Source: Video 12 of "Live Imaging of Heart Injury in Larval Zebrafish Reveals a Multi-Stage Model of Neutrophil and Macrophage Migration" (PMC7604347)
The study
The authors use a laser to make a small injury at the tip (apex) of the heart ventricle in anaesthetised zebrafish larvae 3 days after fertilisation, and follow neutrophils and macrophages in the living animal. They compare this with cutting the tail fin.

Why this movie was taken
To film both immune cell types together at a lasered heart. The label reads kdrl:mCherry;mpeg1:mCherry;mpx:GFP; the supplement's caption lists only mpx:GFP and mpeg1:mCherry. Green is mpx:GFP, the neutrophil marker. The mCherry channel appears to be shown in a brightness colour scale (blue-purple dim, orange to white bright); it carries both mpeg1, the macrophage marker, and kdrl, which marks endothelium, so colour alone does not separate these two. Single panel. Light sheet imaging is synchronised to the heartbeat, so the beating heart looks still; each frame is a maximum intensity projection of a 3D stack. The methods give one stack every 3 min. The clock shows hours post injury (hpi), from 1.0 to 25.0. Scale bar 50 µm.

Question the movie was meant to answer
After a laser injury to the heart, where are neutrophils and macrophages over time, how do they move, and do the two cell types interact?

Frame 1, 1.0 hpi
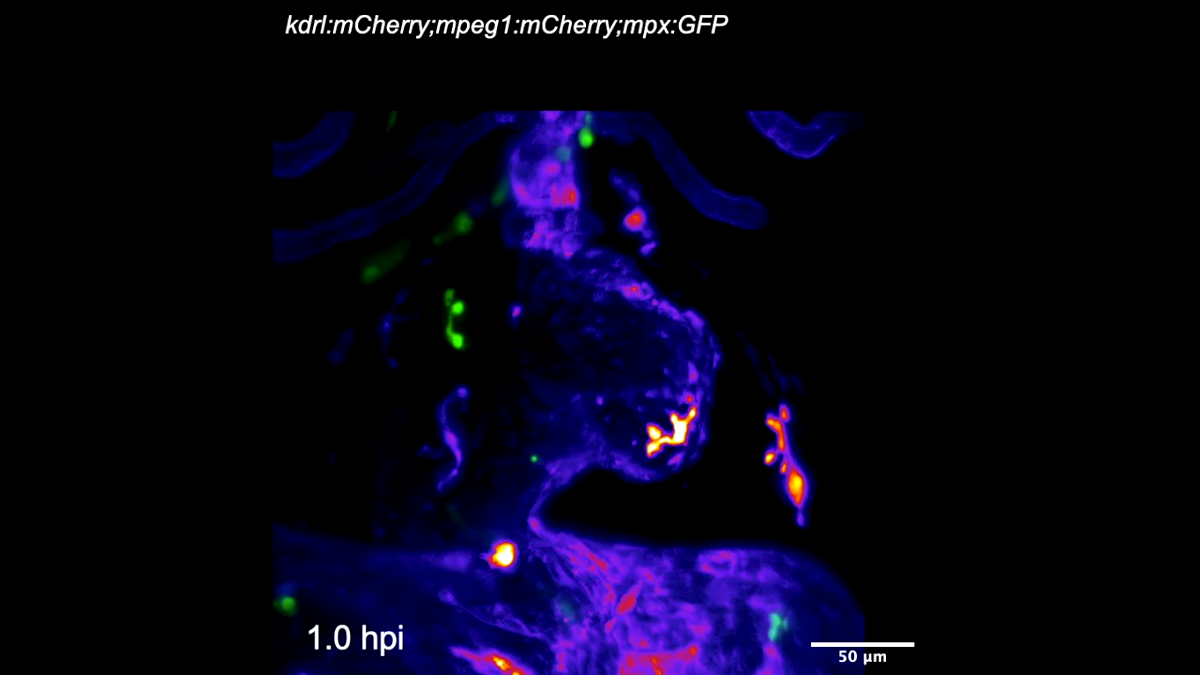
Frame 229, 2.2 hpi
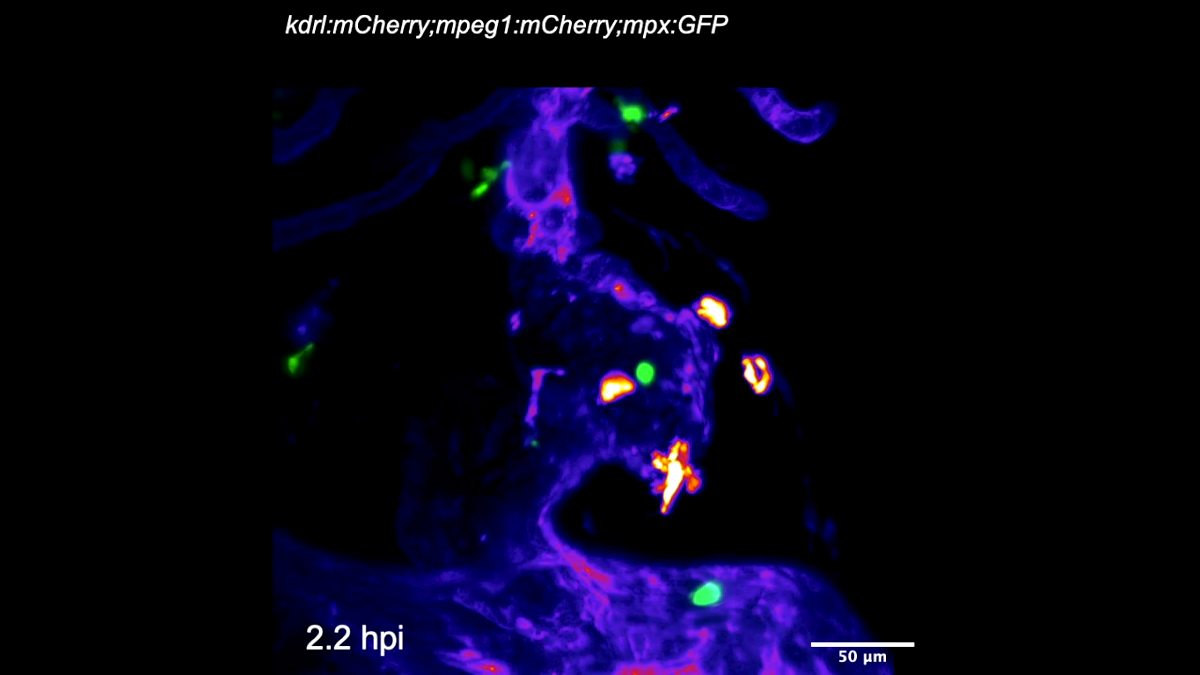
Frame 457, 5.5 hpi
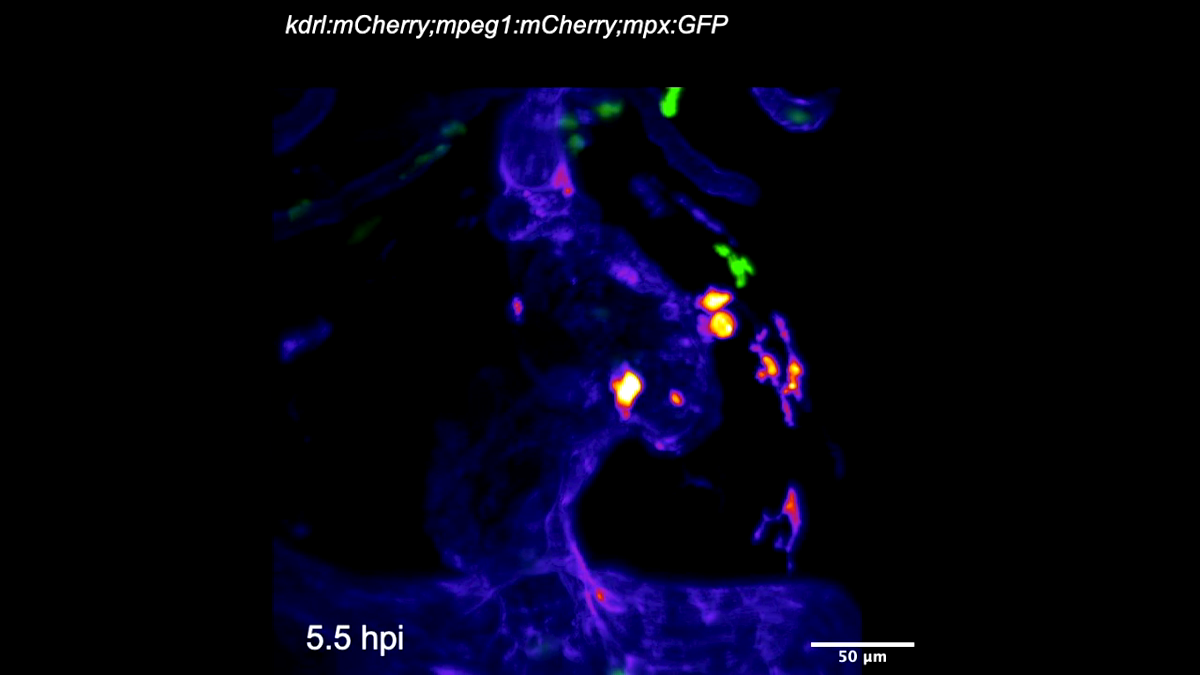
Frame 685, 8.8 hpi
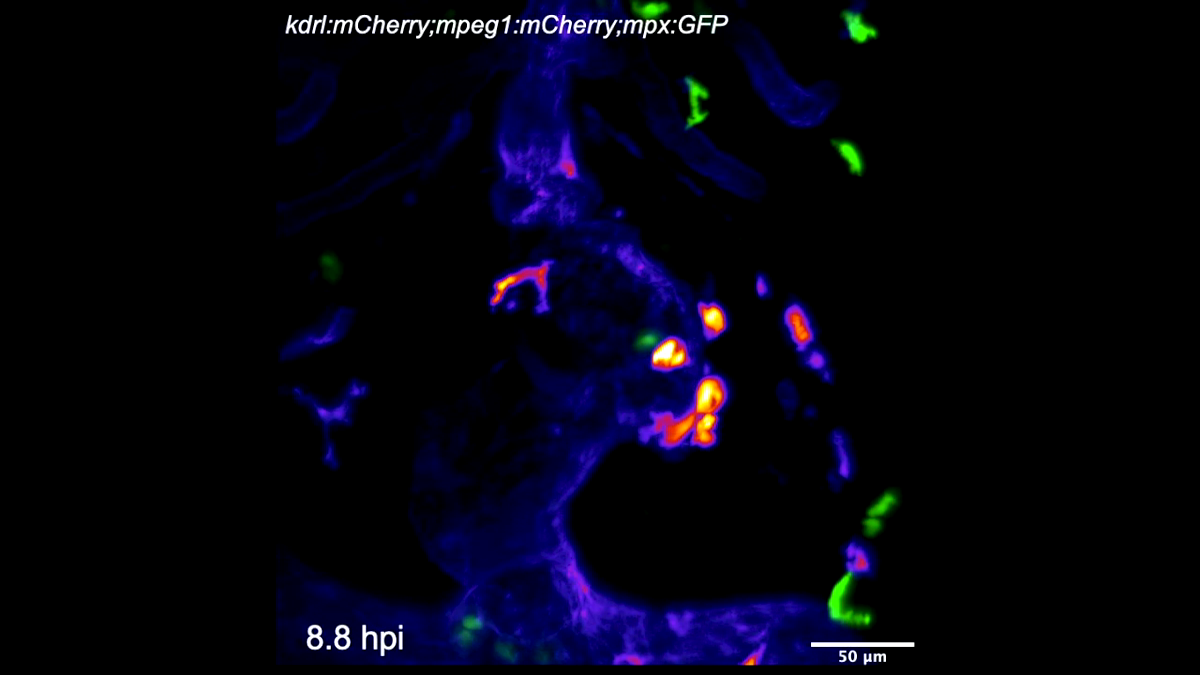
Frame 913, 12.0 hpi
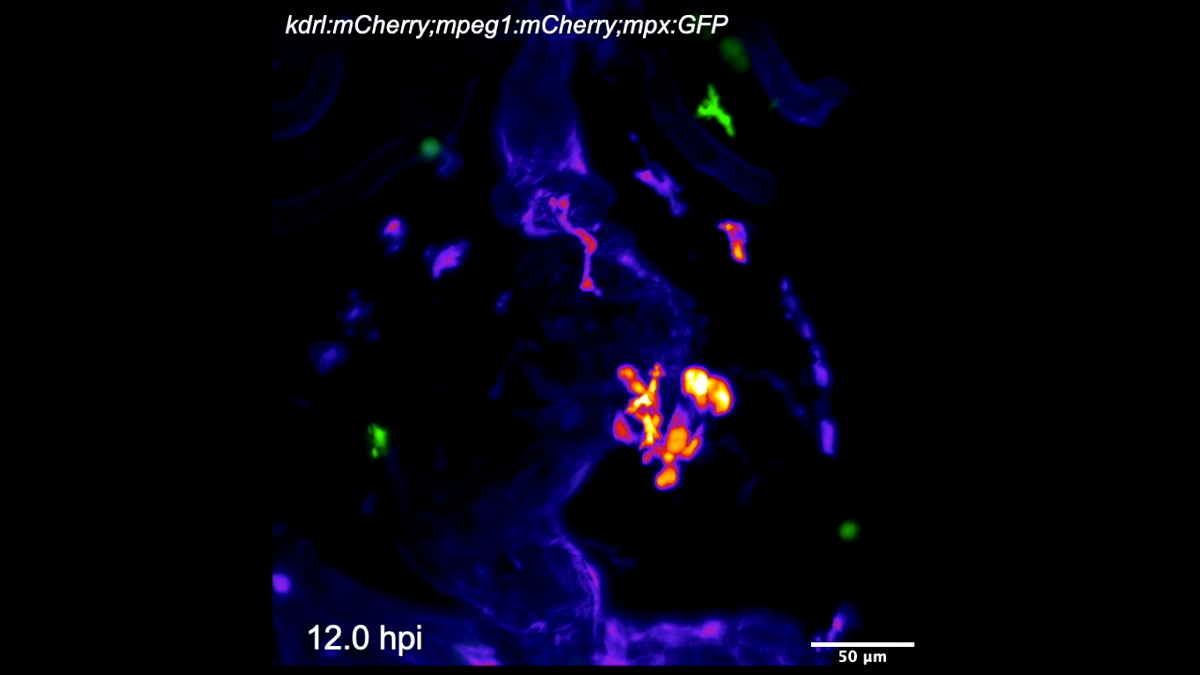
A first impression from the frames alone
The wound is sampled by macrophages for hours before it begins to keep them. Seen: the probable macrophage at the apex at 1.0 hpi has left by about 1.4 hpi. Several others converge or cross there (2.2, 3.4, about 4.6-5.2 hpi) and leave. From about 7 hpi arrivals start to stay, and by 8.8 hpi two or three abut at the apex. Inference: access and arrival are not limiting early. A separate retention cue, such as exposed debris, adhesion ligands, matrix or cell-cell adhesion, may switch on about six hours after injury. This separates recruitment from retention, which endpoint cell counts would merge. Alternatives are that the visitors differ in state from the later stayers, or that some visits were at a different depth from the wound.

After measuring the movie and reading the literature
Early macrophages visit the heart wound, then stay
In one filmed fish, all five early visits by macrophages to the injured heart tip lasted under about 45 minutes and the tip stayed occupied only from about 6.8 hours after injury, but branched macrophages seemed still to pass through after that time while rounder ones stayed, and the one other usable fish did not show the same timing, so a timed wound signal is not supported.

Does a heart wound lack macrophages because they do not come, or because they do not stay? The first reader proposed the second, with a cue for staying that switches on near six hours.

The decisive tests cannot be run on these files: 3D contact, sham larvae, and re-injury. The only other suitable movie did not repeat the pattern (0 of 1).

What is seen is clear in this larva. Within 20 µm of the lesion, 5 of 5 visits before 6.5 hours post injury (hpi) lasted 3-31 min (up to 44 min at 25 µm); the next event began at 6.8 hpi and did not end in the measured window. Threshold and tip movement do not explain this. The zone is narrow: within 45 µm a macrophage is always present. Two compact macrophages remain on or over the ventricle from 1.3 and 2.0 to about 9.6 hpi, but about 40-58 µm from the mark, so they show that the ventricle could hold macrophages early, not that the wound could.

Shape offers a better account than age. The five early visitors were branched or elongated in the stills. After 6.8 hpi, one branched cell crosses the tip and leaves while a compact cell arriving within the same minutes stays. A second branched cell appears to pass at 10.4-11.1 hpi, though it overlaps the cluster. Three of three compact or smooth arrivals stayed. A signal that makes the wound hold every macrophage after six hours does not predict the passers.

Several results weaken this. No compact cell reached the tip before 6.8 hpi, so age and shape are partly confounded. Measured solidity of two of the five early visits overlaps the compact range. The third joiner was elongated, and cluster members look irregular by 11-12 hpi. Compact shape might follow adhesion. Early visitors may have been on the pericardial wall, at another depth.

In Video 11, macrophage cover under the arrow is continuous from 1 to 7 hpi and most persistent at 3-5 h, the reverse order, although crowding prevents single-cell dwell times.

The source paper reports patrol, long residency (545 min), aggregation at the lesion from 2 hpi and more macrophages at 6 hpi. Figure 3 shows a changing origin of recruited macrophages and counts at 24 and 48 hpi that depend on Cxcr1/2 while 2 and 6 hpi counts do not. It does not split dwell by wound age or shape. The follow-up paper describes spherical macrophages from 24 hpi.

So the sequence is real for one heart; the timed switch is not supported; shape-linked staying is a modest lead. Cause is untested.

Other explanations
1. Wound-age retention switch near 6 h, about 15%. For: 5 short visits, then lasting occupancy. Against: 2 of 2 branched cells still pass afterwards (one uncertain); Video 11 shows the opposite order. Not excluded, since no compact cell tested the early tip.
2. Depth, about 17%. For: visitors swing between apex and the space beside and below it, and the source places patrol on the pericardial wall. No z data here, so untested.
3. New arrivals of other origin in the peak phase, about 13%, and compatible with the best reading. For: source Figure 3B shows a larger head and trunk share of recruited macrophages at 6 than 2 hpi; Figure 2C shows numbers rising over that interval. Against: origin of these cells is unknown.
4. Chance first settler with cell-cell holding, about 5% alone. Compatible with growth of the cluster; untested.
5. Drift, retraction or threshold: rejected as sole cause at 15-25 µm; the choice of radius does matter.

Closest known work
Nearest opened: PMC7604347 (source). Same: residency, patrol, rise from 2 to 6 hpi. Left as new: dwell at the tip against wound age and shape, in one larva.
PMC9616726 (opened): same model. Macrophages reach the apex within 2 h, peak at 6 h, take up debris, become spherical from 24 hpi, convert to tnfa+ after arrival. Differs: no dwell measure; compact cells here are seen much earlier.
PMC5596562 (opened): tail fin; transient tnfa+ and lasting tnfa- macrophages. Differs: tissue, population counts over days.
PMC12886890 (passages opened): muscle repair; macrophage subtypes defined by behaviour. Differs: tissue, no dwell match found.
Not opened, search text only: PMC6684839 and PMC7259996, neutrophil retention signals. Ratnayake 2021 appeared only as a citation.

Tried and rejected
Wrong first scale found and corrected. Tip outline too noisy for registration, so fixed and moving discs were compared. Lower threshold gave the same result. A disc at P2 gave one run of about 540-620 min, so the measure can detect early staying. Automatic links of passer and settler jumped to P1 at about frame 577, so their later paths and the whole-track shape and speed averages for those two are not used. Solidity of whole events separates the classes only partly. Video 11 arrowhead could not be found by differencing and was read from a still. Not possible here: 3D contact, sham comparison, photoconversion, re-injury.

